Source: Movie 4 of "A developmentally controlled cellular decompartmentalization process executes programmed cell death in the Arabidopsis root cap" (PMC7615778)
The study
The outermost (distalmost) lateral root cap cells of Arabidopsis thaliana die as a normal part of development. The authors film living root tips carrying fluorescent reporters for different cell compartments to learn what happens inside these cells as they die.

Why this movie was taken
It follows a plasma membrane reporter and a nuclear reporter in the same cells. The root tip is from a 4-day-old wild-type (Col-0) seedling, with no drug treatment described. NLS-tdTOMATO (nuclear reporter) appears magenta. CPK17-mTFP1 (pH-stable plasma membrane reporter, fluorescent tag on the cytoplasmic side) appears to be shown on an intensity scale from dark blue through green to yellow-white; the colours are inferred from the frames. Single panel, maximal Z-projection of confocal slices, registered to compensate for root growth. The printed clock (apparently h:min:s) runs from 00:00:00 to 00:45:00 over 16 frames, about 3 min apart. No scale bar is visible.

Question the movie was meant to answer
In lateral root cap cells that die during filming, do the distributions of the membrane and nuclear reporters change, and how are any changes timed relative to each other?

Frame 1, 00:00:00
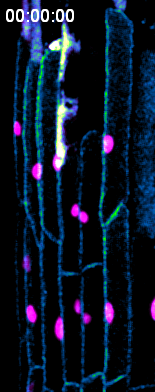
The lateral root cap is a sheath of long cell files around the Arabidopsis root tip. From other work, its oldest cells, at the shootward edge near the start of elongation, are prepared for death by the transcription factor SOMBRERO, then die and are degraded in place with the help of the nuclease BFN1 [PMC11556792]. The rootward neighbours follow in turn.

The two reporters test compartment integrity. CPK17-mTFP1 should stay on the cytoplasmic face of the plasma membrane as long as its lipid anchoring holds, and because mTFP1 is pH-stable, acidification alone should not extinguish it. NLS-tdTOMATO stays concentrated in the nucleus only while import works and the envelope is sealed. The experiment asks whether either reporter redistributes during death, and in what order.

Most cells here are still intact: CPK17 traces thin, continuous outlines, and nuclei are compact ovals pressed against side walls, probably by a large central vacuole. Some cells have apparently died already, in two forms. At the shootward end lies a shrunken, intensely labelled strand with ragged extensions where both reporters are mixed. Beyond the wide cell on the opposite side, a full-width region holds even CPK17 haze and no visible nucleus. The nucleus overlapping the strand's lower end may belong to a neighbour, since the projection merges depths. The long intact cells bordering these remains are the likeliest to die next.

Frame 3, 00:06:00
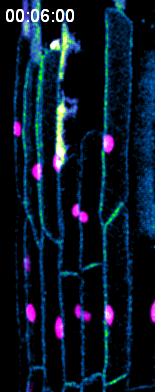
The long cells bordering the remains have not yet crossed into death: over six minutes CPK17 stays confined to their outlines and NLS-tdTOMATO stays packed inside compact nuclei, so neither membrane anchoring nor nuclear import and sealing has visibly failed. Any preparation for death already under way is not reported by these markers.

Further rootward, the paired nuclei on either side of a shared wall slide a little along it and end up closer to level, while keeping their label. That is probably ordinary actin-myosin transport in living cells, though a small tilt of the tissue could contribute.

The dead strand keeps its shape and mixed label, so clearance is slow on this timescale. The nucleus at its lower end also stays oval and sharp, which favours its belonging to a living neighbour. CPK17 looks slightly stronger in one strand at the shootward edge, but a focus shift could explain that.

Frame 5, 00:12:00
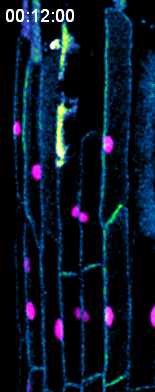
The cell beside the old remains dies within these six minutes, and its membrane and nuclear reporters are released in the same three-minute interval. By 00:09:00 CPK17 has left much of its plasma membrane: the outline it contributed to the shared wall fades, while label gathers in a bright strip along the opposite side, a bead and the rootward corner. This is probably the thin cytoplasm around a still-intact vacuole. NLS-tdTOMATO, absent from these places at 00:06:00, now appears weakly in them too, even along the shared wall where CPK17 is not bright. The nucleus still stands out, with CPK17 overlapping and perhaps entering it. The nuclear envelope has therefore probably begun to leak while the nucleus is still recognisable; failed import alone would not readily account for a spread this fast.

By 00:12:00 the nucleus and strip are gone and weak CPK17 haze fills the whole cell outline, with only a trace of NLS-tdTOMATO. That is best explained by vacuole rupture, which would dilute cytoplasm and nuclear contents into the lumen. CPK17 shedding and nuclear leakage thus both come before collapse, and neither is seen to lead. Lost lipid anchoring could explain the shedding, but the trigger is not shown.

Neighbouring cells keep sharp membranes and nuclei, so death is confined to one cell. The overlapping nucleus did belong to a living neighbour.

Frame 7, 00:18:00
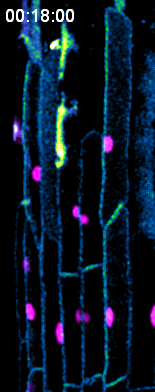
A second cell, the outermost one on the flank, crosses into death between 00:15:00 and 00:18:00. At 00:15:00 its outline and oval nucleus were still normal. By 00:18:00 CPK17 has left the long outer membrane and gathers at the cell's rootward end and on the nucleus, while NLS-tdTOMATO keeps a bright core but blurs into a mixed halo at about half its former brightness. NLS-tdTOMATO also appears faintly along the cell's inner side and in the CPK17 patch at the rootward end, both far from the nucleus. It is therefore escaping into the peripheral cytoplasm, most simply through a leaking envelope. As in the first cell, membrane shedding and nuclear leakage fall within one interval, so neither can be placed first.

The first dead cell still holds its diffuse CPK17, which has become brighter by roughly 40% since 00:12:00, so released label is neither escaping nor being destroyed quickly. The remains just shootward of the flank spread and shift, perhaps because the dying cell loses turgor. The cell sandwiched between the two deaths keeps a sharp membrane and nucleus, so death is not simply spreading by contact.

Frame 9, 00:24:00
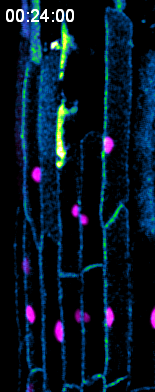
The flank cell completes its collapse by 00:21:00, repeating the first cell's sequence. Its blurred nucleus and the CPK17 gathered at its rootward end both disappear within one interval, and a faint haze of CPK17 mixed with NLS-tdTOMATO spreads along the length of the cell. The nuclear reporter has therefore been released, at least in part, rather than simply destroyed. The likeliest cause is vacuole rupture, which would let the contents of cytoplasm and nucleus mix through the lumen, although no tonoplast marker is present to prove it. Both reporters had already redistributed by 00:18:00, so membrane shedding and nuclear leakage come first and collapse follows by about one frame.

From 00:21:00 to 00:24:00 little changes: the haze persists in both dead cells, so collapse is fast and clearance slow. The cell between them keeps its sharp membrane and compact nucleus. The flared remains shootward of the flank draw back into a narrow strand, probably passively, as the tissue settles.

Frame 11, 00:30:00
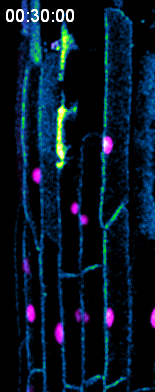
No further cell dies in these six minutes. The cell sandwiched between the two dead ones keeps CPK17 on its membrane and NLS-tdTOMATO in a compact oval nucleus, now at least nine minutes after the flank cell collapsed. Contact with dying neighbours is therefore not enough to kill it quickly, and timing probably depends on each cell's own developmental state.

Both dead cells hold their haze within much the same boundaries, so walls, and perhaps remnant membranes, seem to retain the released protein, while degradation is slow. The old remains may be turning over piecemeal: a small fragment beside the shootward strand loses much of its CPK17 signal by 00:30:00, leaving relatively more nuclear reporter, though drift out of focus is possible.

In the wide cell on the opposite side, CPK17 overlaps the nuclear edge somewhat more at 00:30:00. Its outline remains continuous, so this is probably the adjacent membrane in projection rather than CPK17 entering the nucleus.

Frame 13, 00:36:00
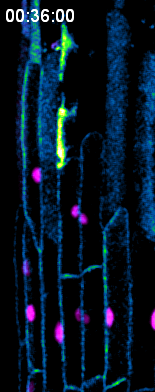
The wide cell on the opposite side now dies, giving the clearest view yet of the sequence. At 00:33:00 CPK17 has left the smooth plasma membrane: the faint face-on membrane signal across the cell is lost, and label gathers in beaded peripheral strips, at both ends and most strongly in and around the nucleus. NLS-tdTOMATO, absent from the cell periphery at 00:30:00, now appears weakly in the strips and in a halo around the nucleus. Nuclear contents are therefore already leaking into the cytoplasm in the first frame that shows CPK17 shedding. How much stays in the nuclear core cannot be judged, because both labels are too bright there to separate. The dark lumen suggests the vacuole is still intact, confining both released proteins to the thin cytoplasm.

By 00:36:00 strips and nucleus are gone and a CPK17 haze fills the cell, as expected if the tonoplast ruptured. NLS-tdTOMATO is too faint here to tell dilution from destruction. The rootward neighbour keeps its nucleus and its own membrane at the now dimmer shared end wall, so collapse stays within one cell.

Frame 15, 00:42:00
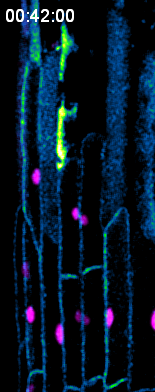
No further cell visibly collapses in these six minutes. The wide cell that died by 00:36:00 keeps CPK17 haze within the same outline, as the first dead cell does, now about 30 minutes after its collapse, and the haze does not weaken in either. Release and mixing therefore take only minutes, while loss of the freed protein is much slower. mTFP1 staying visible in a lumen that is probably acidic fits its pH stability.

Older debris is being lost in places: the small fragment beside the shootward strand continues to shrink and lose both labels, while the strand itself holds its CPK17. Clearance is thus patchy, with some remnants going well before others.

The sandwiched cell still has its nucleus, about 21 minutes after the flank cell collapsed, and its membrane facing the first dead cell is steady. The paired cells beneath the old remains keep the same weak membrane label as before and compact nuclei. The small CPK17 spot between those nuclei varies from frame to frame and lies where their shared wall passes between them, so it is probably membrane in projection. The rootward cells remain intact.

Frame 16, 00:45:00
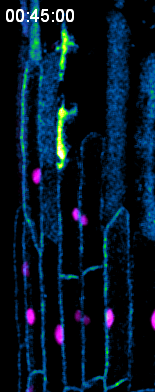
No new death begins in the last three minutes. The paired cells beneath the old remains keep weak but continuous-looking CPK17 outlines, compact nuclei and dark lumens. The sandwiched cell also keeps its nucleus, 24 minutes after the flank cell collapsed.

All three dead cells still hold CPK17 haze. In the first one it remains denser in the shootward half than toward the rootward end, as it has since collapse, which may reflect the depth of the cell in the projection or incomplete mixing. The fragment beside the shootward strand has nearly gone.

Across the movie, three cells die separately with one pattern. CPK17 leaves the plasma membrane and, in the same frame, NLS-tdTOMATO appears outside the nucleus in the thin peripheral cytoplasm, while the lumen is still dark. About one interval later the nucleus is gone and CPK17 fills the cell. Membrane shedding and nuclear leakage are therefore early and simultaneous to within three minutes, and probable vacuole rupture follows. Which of the two early events starts first is beyond this sampling.

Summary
The lateral root cap sheathes the root tip, and its oldest cells die singly at the shootward edge, where older corpses already lie. Living cells hold CPK17 at the plasma membrane and NLS-tdTOMATO in compact nuclei. Three cells died in 45 minutes. In the first, beside the old remains, CPK17 had left the membrane and nuclear label had reached the periphery by 00:09:00; by 00:12:00 its nucleus was gone and haze filled the cell. The flank cell followed at 00:18:00 and 00:21:00, and the wide cell opposite at 00:33:00 and 00:36:00.

Both released proteins first occupied peripheral strips and cell ends, probably thin cytoplasm around an intact vacuole. Tonoplast rupture would then mix the contents, although no vacuole marker shows it. CPK17 haze persisted to the end, so release is fast and clearance slow. The cell between the first two deaths kept its membrane and nucleus, so contact with dying neighbours did not kill it within the movie.

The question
Yes, both distributions change, and they begin to do so together. In all three cells, the first frame showing CPK17 off the membrane also shows NLS-tdTOMATO outside the nucleus, in strips and at cell ends where it was absent one frame earlier. This is weak but repeated, and living membranes of similar brightness show none. The flank cell shows it most openly, with the nucleus at about half brightness. Complete nuclear loss and filling of the cell come about one interval later.

The movie therefore answers that membrane shedding and nuclear leakage coincide to within three minutes and that both precede the probable vacuolar collapse. It cannot say which starts first inside that interval. A companion film with an ER-lumen reporter supports the separation from collapse: nuclear label entered the peripheral strips roughly 25 to 30 minutes before it filled the lumen.

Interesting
CPK17 gathered on nuclei before they disappeared. With the envelope already leaking, it may enter, or it may simply crowd the perinuclear cytoplasm. I am moderately confident of the overlap, but not of entry. Single-plane imaging every few seconds with an envelope marker and a free cytosolic protein would distinguish these and order the two early events.

In the shootward remains, NLS-tdTOMATO falls by more than four-fifths between 00:00:00 and 00:45:00 while CPK17 hardly changes; living nuclei lose much less. NLS-tdTOMATO may be degraded in corpses, or bleached without replacement. I am moderately confident of the difference, though bright living nuclei saturate the display and may hide some bleaching. A small fragment beside the strand loses both labels and nearly vanishes, so clearance varies locally. Swapping the fluorophores and varying laser exposure would test this.

Recent corpses keep their outlines, whereas some old remains are shrunken strands. A hazy region beyond the wide cell, probably a cell dead before filming, also stayed unshrunken throughout. Shrinkage may be a late stage or a different fate; the difference is clear, the explanation uncertain. Following corpses for hours with a wall stain, in wild type and *bfn1*, would show whether haze-filled cells become strands and whether nuclease activity matters.

